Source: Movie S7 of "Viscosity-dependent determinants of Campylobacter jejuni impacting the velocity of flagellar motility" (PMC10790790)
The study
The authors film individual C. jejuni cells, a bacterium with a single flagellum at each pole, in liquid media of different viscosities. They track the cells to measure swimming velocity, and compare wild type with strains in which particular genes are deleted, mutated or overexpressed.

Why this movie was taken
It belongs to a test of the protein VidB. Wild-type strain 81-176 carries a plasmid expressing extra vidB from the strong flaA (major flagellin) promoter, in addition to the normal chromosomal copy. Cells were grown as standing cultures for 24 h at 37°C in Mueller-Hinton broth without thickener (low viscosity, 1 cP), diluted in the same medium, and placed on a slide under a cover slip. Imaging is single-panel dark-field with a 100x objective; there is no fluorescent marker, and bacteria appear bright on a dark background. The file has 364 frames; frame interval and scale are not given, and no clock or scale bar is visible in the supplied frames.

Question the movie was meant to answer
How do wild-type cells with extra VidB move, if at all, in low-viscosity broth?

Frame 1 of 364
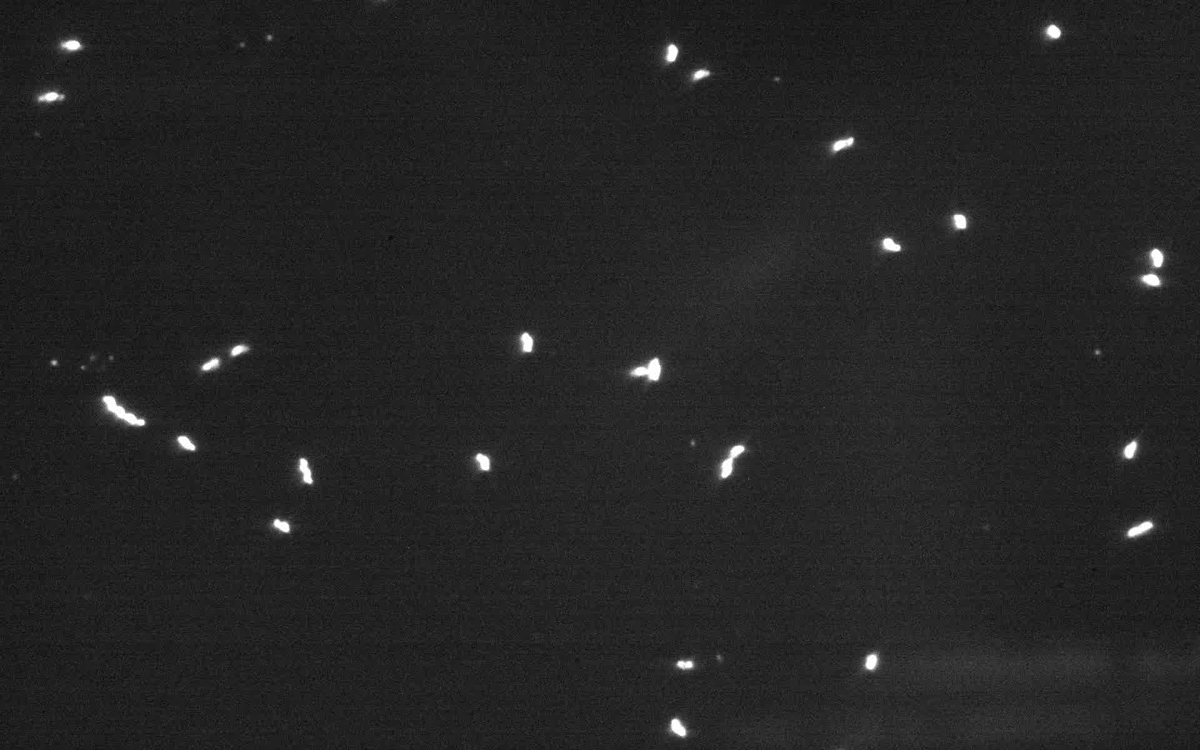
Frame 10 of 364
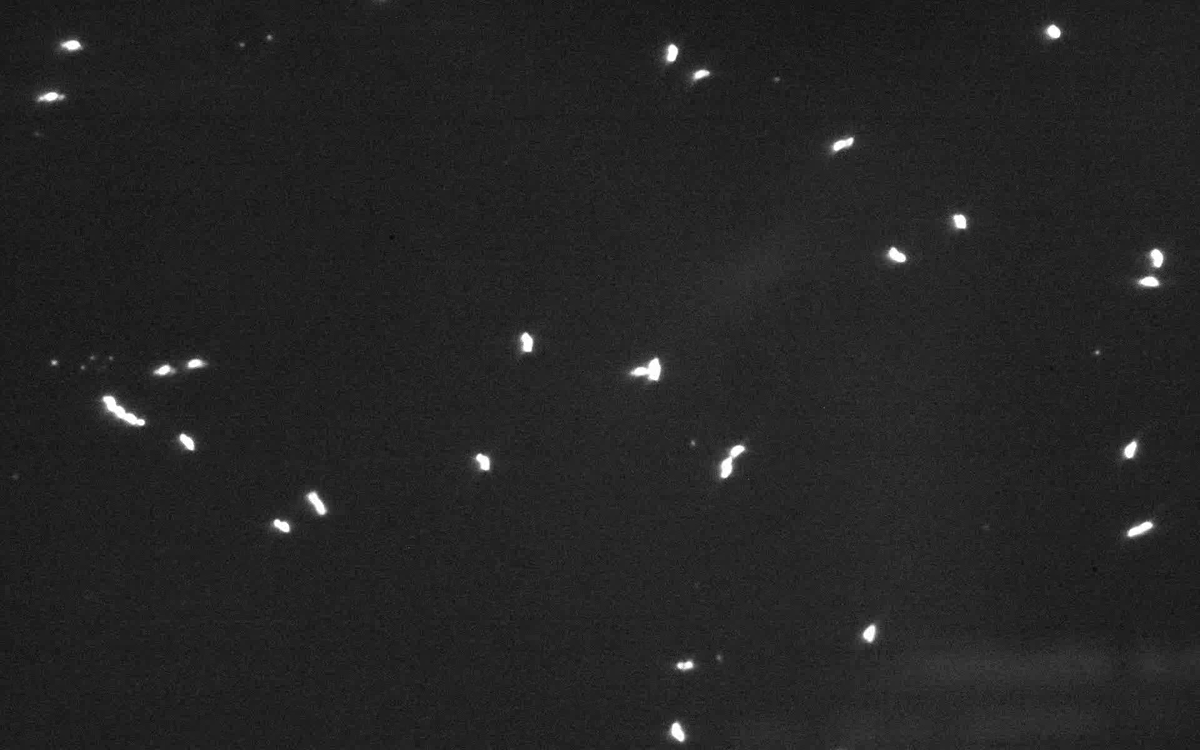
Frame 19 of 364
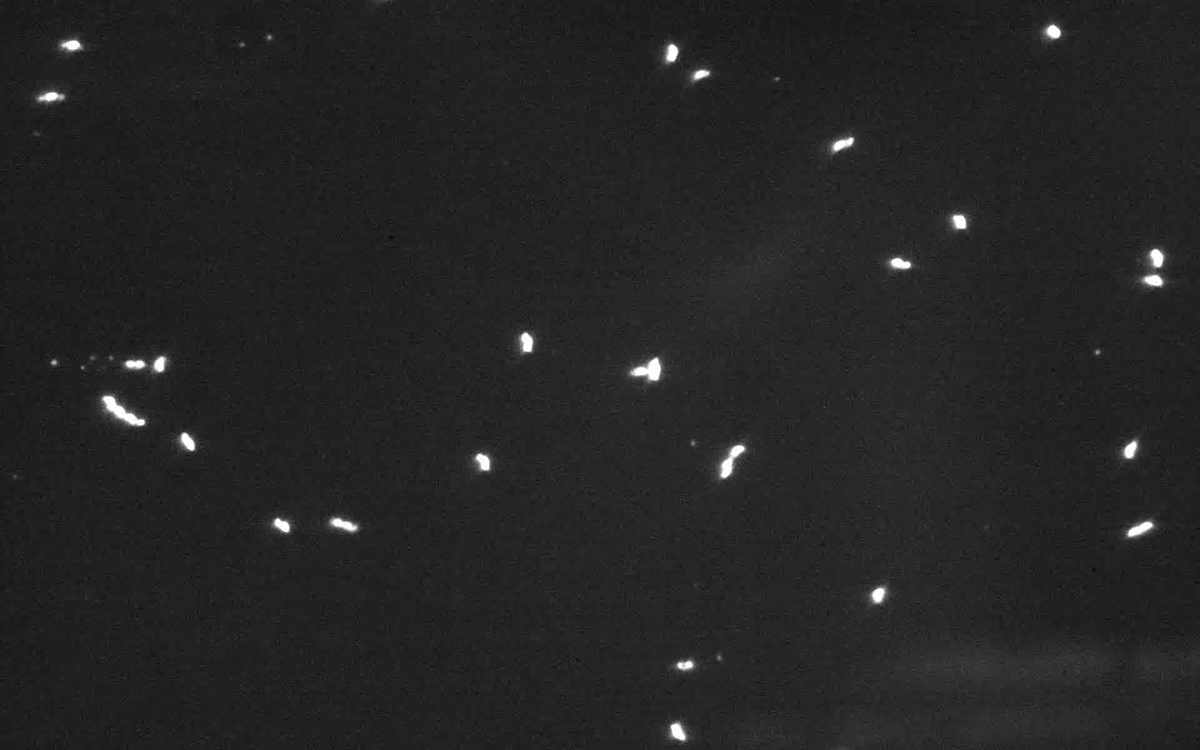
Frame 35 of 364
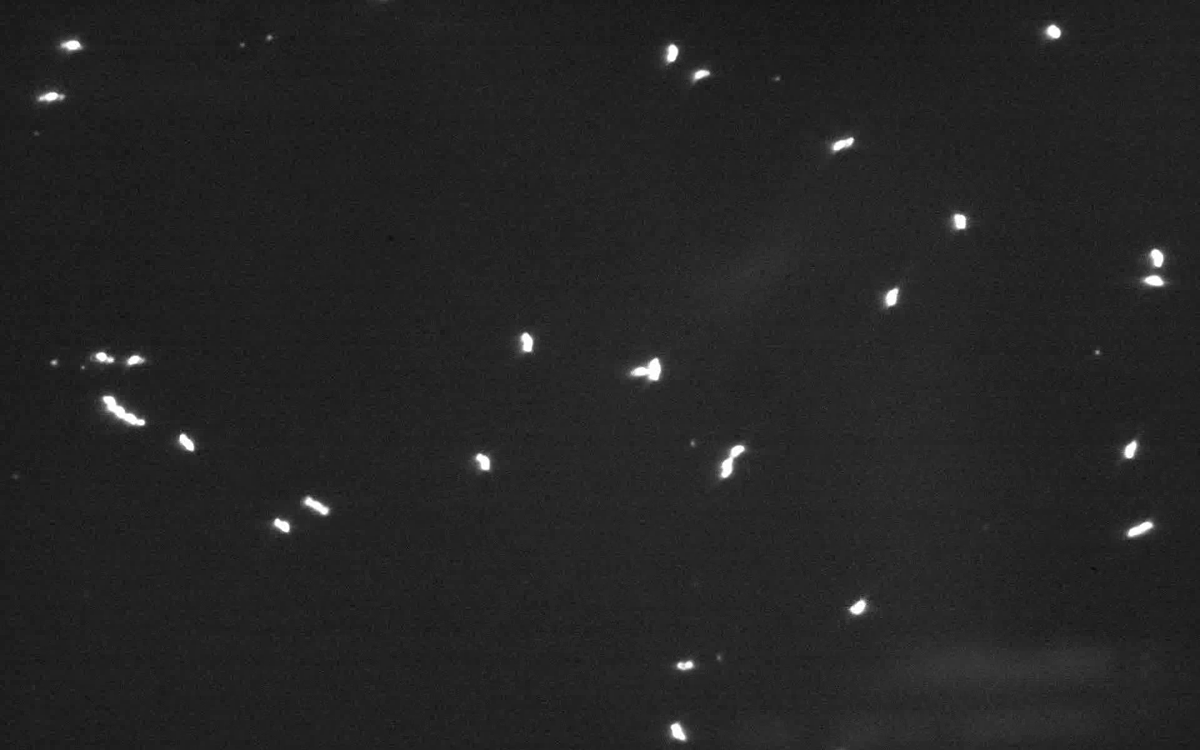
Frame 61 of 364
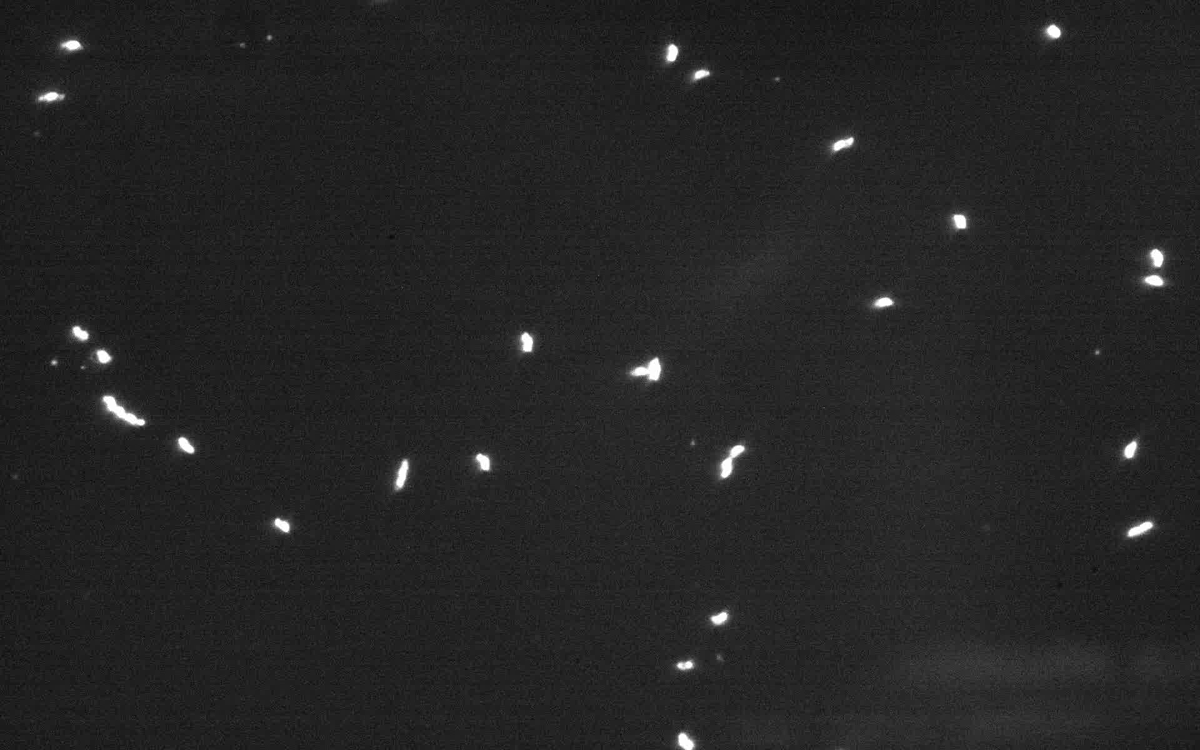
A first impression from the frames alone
The same member leads the pair for the whole movie, and the pair halts and folds but never sets off trailing member first. Seen: following the two bodies between frames, the leader in frame 1 still leads during the leftward, upward, rightward and downward legs up to about frame 341. This holds despite roughly eleven folded halts. The long rod changes its leading pole about a dozen times in the same movie. Inference: if both sisters had equal motors at their outer poles, the pair should sometimes leave with the other member in front. A fixed order suggests an asymmetric unit: the leader pulls a flexible link taut, and when it backs, or the trailing member pushes, the link buckles and travel stops. The folds could then be failed reversals, at a count close to the rod's reversals. The trailing member may have a weaker, braked or immature motor.

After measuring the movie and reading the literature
Linked bacterial pair keeps one permanent leader
In one movie, one joined pair of Campylobacter cells swims across the field with the same cell always in front, and in all nine clear restarts after the pair stops and folds it is again that cell which moves off first.

The decisive tests could not be run: no flagella are visible and no non-switching strain was filmed. What follows is one linked pair in one movie; its cause is untested.

A single Campylobacter jejuni cell carries a flagellum at each pole and reverses by exchanging which one is wrapped (PMC7332011). A linked pair might therefore travel either way. This one does not. I tracked both members through all 364 frames without ambiguity, and close views of the tightest folds show no exchange. Travel with the original leader in front sums to 1461 px, against 43 px the other way in 11 short excursions, none above 8 px. During runs the members stay 32.1 +/- 1.1 px apart, close to the maximum, so the link is probably taut and the leader pulling.

The pair folds twelve times. The leader backs at nine onsets, in four of which the trailing member also comes inward; at the other three the leader does not back. In nine of nine clear restarts the leader moves off first, within 17 degrees of the old heading. The same rule finds twelve direction changes in the long rod, so it can detect reversals, but only one in 250 frames in a lone cell, so persistence alone is unremarkable. Other cells move during the halts, so they are not frozen frames.

Several measurements count against the proposed cause. The trailing member advances at least 5 px at seven of twelve onsets, so it may be pushing; the pair also halts straight, twice; and during one long fold it is so still (0.03-0.21 px) that contact with the glass is likely. A weak or braked trailing motor, and a septum rather than tangled flagella, remain inference.

Nor can this be tied to VidB. Two wild-type pairs swam behind one leader for about 75 and 33 frames without folding; a third candidate, touching a stuck clump, moved both ways. Folding was not repeated in the five other movies.

The source paper uses the movie only for velocity; its returned passages, Fig 7 and supplement text do not mention pairs. The central idea is already in print: flagella-linked C. jejuni 'cell-trains' 'appeared to contain a dominant cell, leading the swimming cells' (PMC4519771). What remains new is a count of fold, pause and leader-first restart in one pair. Labelled flagella on many linked pairs, with a non-switching mutant, would test the mechanism.

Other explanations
1. Surface sticking as main cause of the halts (about 25%). FOR: sd only 0.03-0.21 px at frames 178-184, too still for a free pair (inference); another cell stops and starts (207 steps <0.3 px). AGAINST: does not explain backward leader steps or the constant leader. Untested: no depth information.
2. Both cells motile, folds are both outer flagella pushing inward (about 25%). FOR: both move inward in 4 of 12 onsets; the trailer closes up in 3 more. AGAINST: predicts some trailing-first restarts, seen in 0 of 9.
3. Trailing cell has no working flagellum (about 20%). FOR: fixed order, taut link. AGAINST: it advances at 7 of 12 onsets, though link recoil or residual towing could do this.
4. Reversals are rare anyway: a lone cell reversed once in 250 frames. This weakens the fixed order as evidence; the restarts carry most of the weight, and they are 9 events in one pair, not independent cells.
5. Identity error: excluded. Repeated frames: excluded.
Percentages overlap.

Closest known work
Nearest: PMC4519771 (opened by keyword). C. jejuni cj1387c mutant forms flagella-linked motile 'cell-trains' that 'appeared to contain a dominant cell, leading the swimming cells, as gross directional changes were not observed', and asks how dominance arises. Same: species, linked swimmers, constant leader. Differs: other mutation, qualitative remark; no folded halts or counts in the passages read. Left as new: one pair's fold, pause and leader-first restart, with counts.
PMC7332011 (opened by keyword): single C. jejuni reverse by exchanging the wrapped flagellum; both daughters inherit a functional motor. No linked pairs in passages read.
Seen only as search openings: PMC6158295 (H. suis single-cell modes), PMC9568603 (Caulobacter separation on beads), PMC3228812 (flagellar number and division).

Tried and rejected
Blob tracker lost members in close folds; replaced. Global frame freezing as cause of halts: rejected. WT candidates: the one at frames 202-298 touches a stuck clump and moves both ways (20/17 px); it may be a chance neighbour or a caught pair, so it is reported as possible counter-evidence rather than dismissed. WT pair A: forward tracking in a check jumped to another cell at frame 57, so its span rests on the automated track of a check and the frames of a check. WT pair C was contaminated before about frame 64 and after about 97. Equal counts of folds and rod changes (12 and 12) come from one pair and one rod and are treated as coincidence.

